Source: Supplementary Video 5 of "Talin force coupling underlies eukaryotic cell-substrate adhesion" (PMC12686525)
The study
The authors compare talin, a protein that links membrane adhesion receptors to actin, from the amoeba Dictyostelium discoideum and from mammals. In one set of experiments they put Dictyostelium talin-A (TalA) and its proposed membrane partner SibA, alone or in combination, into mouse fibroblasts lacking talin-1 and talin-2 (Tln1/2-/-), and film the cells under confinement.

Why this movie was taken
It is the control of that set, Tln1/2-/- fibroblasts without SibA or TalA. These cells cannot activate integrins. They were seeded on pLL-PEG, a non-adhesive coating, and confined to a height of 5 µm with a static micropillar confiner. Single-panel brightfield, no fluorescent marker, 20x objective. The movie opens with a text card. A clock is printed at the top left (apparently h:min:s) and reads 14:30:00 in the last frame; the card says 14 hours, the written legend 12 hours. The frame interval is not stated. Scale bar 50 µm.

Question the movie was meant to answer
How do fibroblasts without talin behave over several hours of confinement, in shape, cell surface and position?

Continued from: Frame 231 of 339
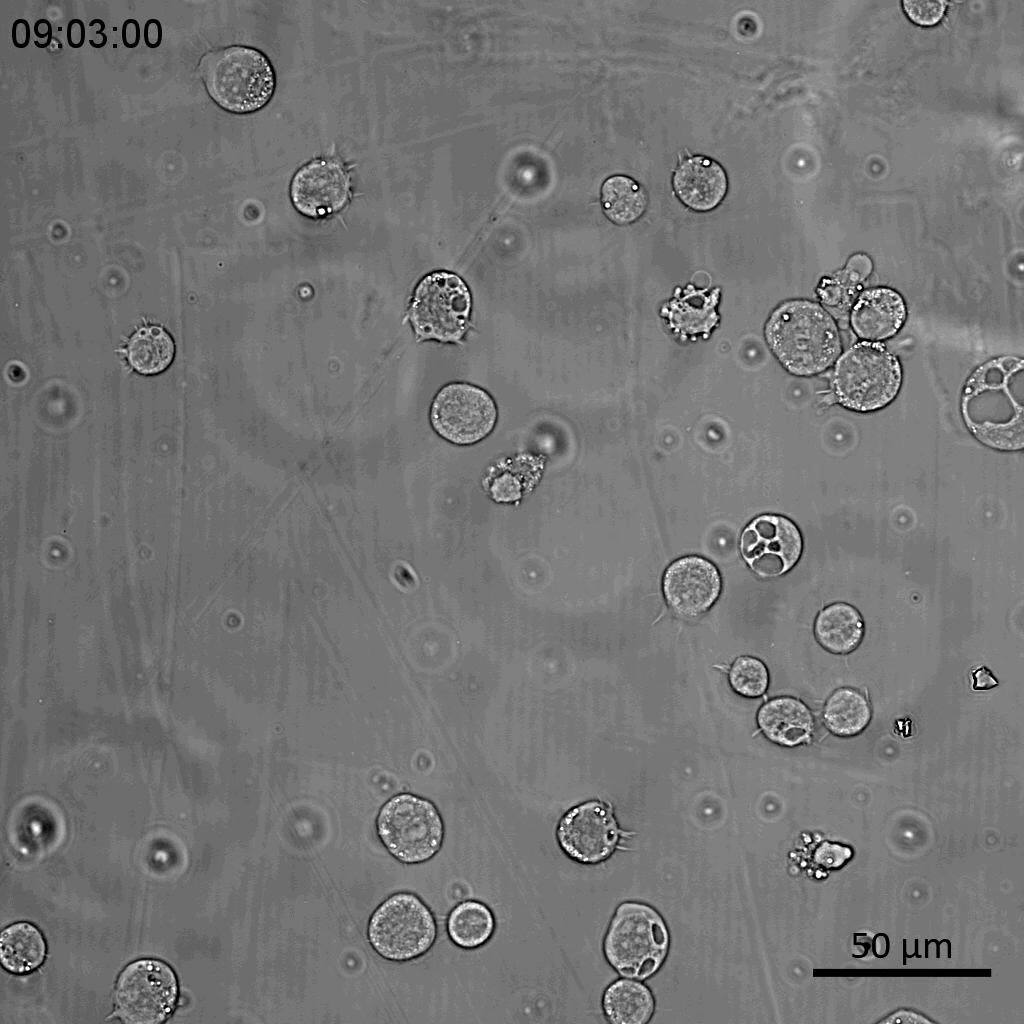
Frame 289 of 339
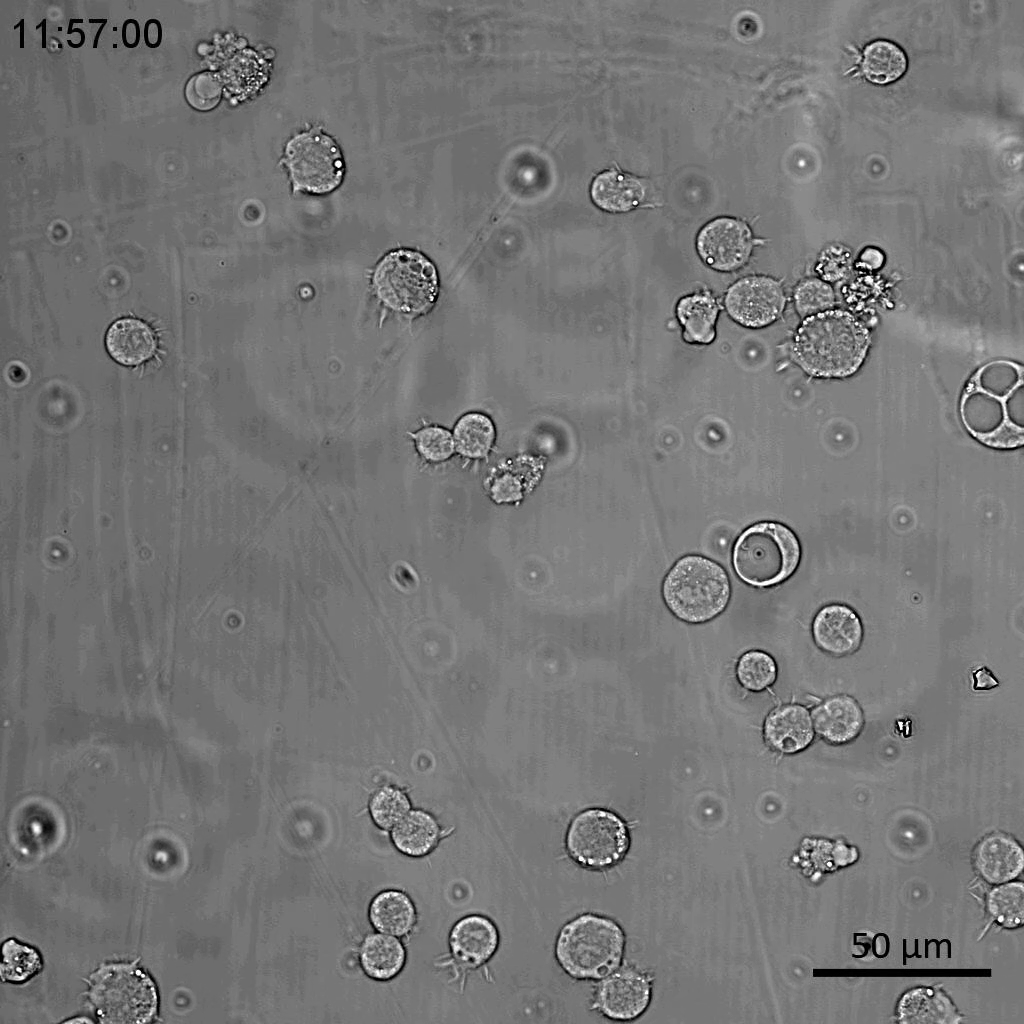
The talin-null cells keep dividing without having spread. Four cleave within about 70 minutes: one in mid-field at about 9:36, one at lower left at 10:00, the cluster's left cell at about 10:20 and another at lower left at about 10:40. The cluster cell and the last one hold a central band, probably metaphase chromosomes, for over 70 minutes beforehand, and the cluster cell cleaves unequally, into about 17 and 10 µm. In HeLa cells, flattening to 3–7 µm gives slow and unequal divisions (PMC3382600), so confinement is a plausible cause here. Talin-null fibroblasts described elsewhere carry SV40 large T antigen (PMC4749545); if this line does too, that could explain division without anchorage.

The pale cell widens again to about 19 µm as its vacuoles give way to a single giant one, so its fluid loss was reversible.

Death also spreads. The uppermost left cell collapses at about 9:20 into a granular, blebbed mass, so its earlier bulge may have been early injury rather than crawling. A second cluster cell blebs and shrivels at about 10:10, and the spiky cell stays shrunken. A few intact cells shift 12 to 19 µm.

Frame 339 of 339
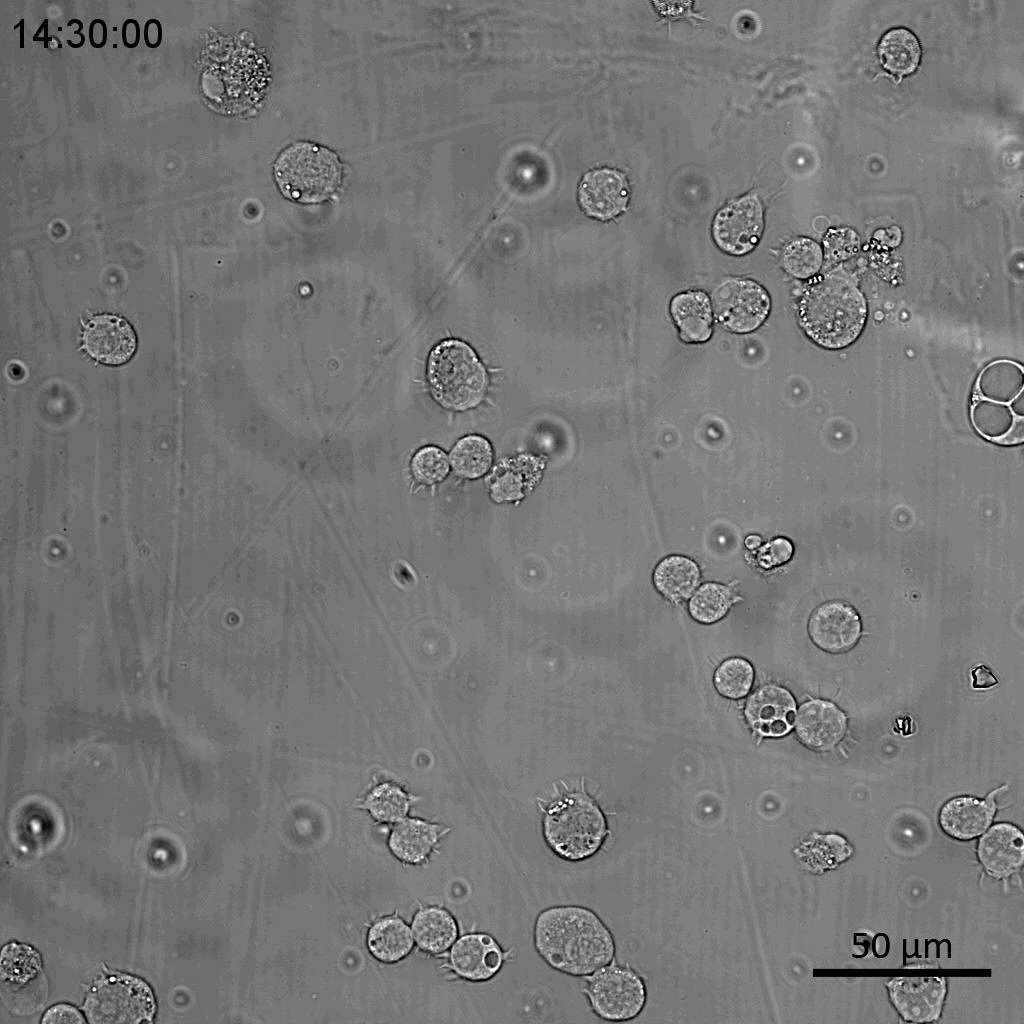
The talin-null population ends its recording still dividing and dying, but never spreading. The pale cell collapses within about six minutes, near 12:18, into a shrunken remnant with pale balloons, so its earlier fluid loss and refilling delayed death at best. Vacuole overload or rupture could have killed it, yet the large vacuolated cell at the field edge persists, so vacuolation alone isn't promptly lethal. Its 19 µm neighbour cleaves minutes later, at about 12:22, into two touching cells of 12 to 13 µm. The uppermost left remnant becomes flat and low in contrast, suggesting loss of membrane integrity.

One spiky, vacuolated cell moves about 30 µm toward the mid-field pair, averaging 0.2 µm/min, while nearby debris and the pair itself hardly move. That argues against local flow and favours friction-driven crawling; it carries spikes around its edge but no stable leading bleb. A daughter pair swings round to touch a neighbour that gains new vacuoles.

Talin loss thus leaves actin spikes, cortical remodelling and division intact, with mostly modest displacement, but not strictly immobile cells.

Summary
Without talin, these fibroblasts cannot activate integrins, and the non-adhesive coating offers little else to grip. Actin and myosin therefore mainly round and reshape the cells. At 0:03–0:15 they are compact, and their spikes, probably filopodia, turn over within minutes while bodies shift only a few micrometres. In the next hours some cells fill with giant vacuoles. Several empty them again: one shrinks from 29 to about 16 µm between 4:12 and 5:15, and another loses its vacuoles and then divides at about 5:50. At least eight divisions are visible between 1:36 and 12:24, four of them between 9:33 and 10:42. At least six cells collapse into blebbed remnants from about 5:10 on, three of which had held giant vacuoles. The pale cell swells, shrinks, refills and finally collapses at about 12:18. Shared drift is about 7 µm in all and mostly over by 3:27, so later displacements are real. Most cells stay near their sites, but a few crawl 30–65 µm at 0.2–0.5 µm/min, in different directions. No cell spreads broadly. Death probably reflects several stresses.

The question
The movie largely answers it. Shape is clear: intact cells stay rounded, oval or briefly teardrop-shaped and never spread (frames 51–339). Surface is fairly clear: spikes persist and move around the cell, blebs are occasional in living cells, and lasting, extensive blebbing accompanies apparent death, although one daughter blebbed all over and recovered within minutes (frames 155–158). Position is also fairly clear: most cells shift modestly, while a few move tens of micrometres, some with a flattened or granular front and a smooth rear. Against stationary debris this looks like friction-based crawling, but cell-cell pulling also moves some cells. In the companion movies, automatic tracks give a median two-hour displacement of about 4 µm here, 3 µm with SibA and 12 µm with SibA plus TalA. These are rough figures, because debris lowers the value here and crowding breaks tracks in the others, but they fit a low-motility control. Without an unconfined or mammalian-talin comparison, neither confinement nor talin loss can be assigned as the cause of vacuoles, death or slow divisions.

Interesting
First, vacuoles form in only some cells and can reverse. Macropinosomes normally can recycle to the surface, whereas in the death called methuosis Ras-induced vacuoles apparently did not return their contents (PMC4329815). Cells here expel the fluid and may go on to divide, so classic methuosis is not the whole story. I am confident of the vacuoles and their loss, unsure of the cause. Fluorescent dextran, LAMP1 labelling and PIKfyve or macropinocytosis inhibitors, with and without confinement, would test it.

Second, cells divide without spreading. Talin-null fibroblasts described elsewhere carry SV40 large T antigen and still proliferate, though more slowly than controls (PMC4749545), which could explain it if this is the same line. Two cells hold a metaphase-like band for over 70 minutes and some daughters are unequal, as in confined HeLa cells (PMC3382600). I am confident of division, less so of delay. Labelled chromosomes, filmed with and without the ceiling, would show whether confinement slows mitosis.

Third, a few cells crawl with a front and a rear although they lack talin, so some polarity of actin assembly survives without an integrin clutch. I am confident of the movement, moderately of friction as its basis. LifeAct and myosin imaging, varied ceiling height and a coating of different friction would test it, and fascin labelling would separate filopodia from retraction fibres.

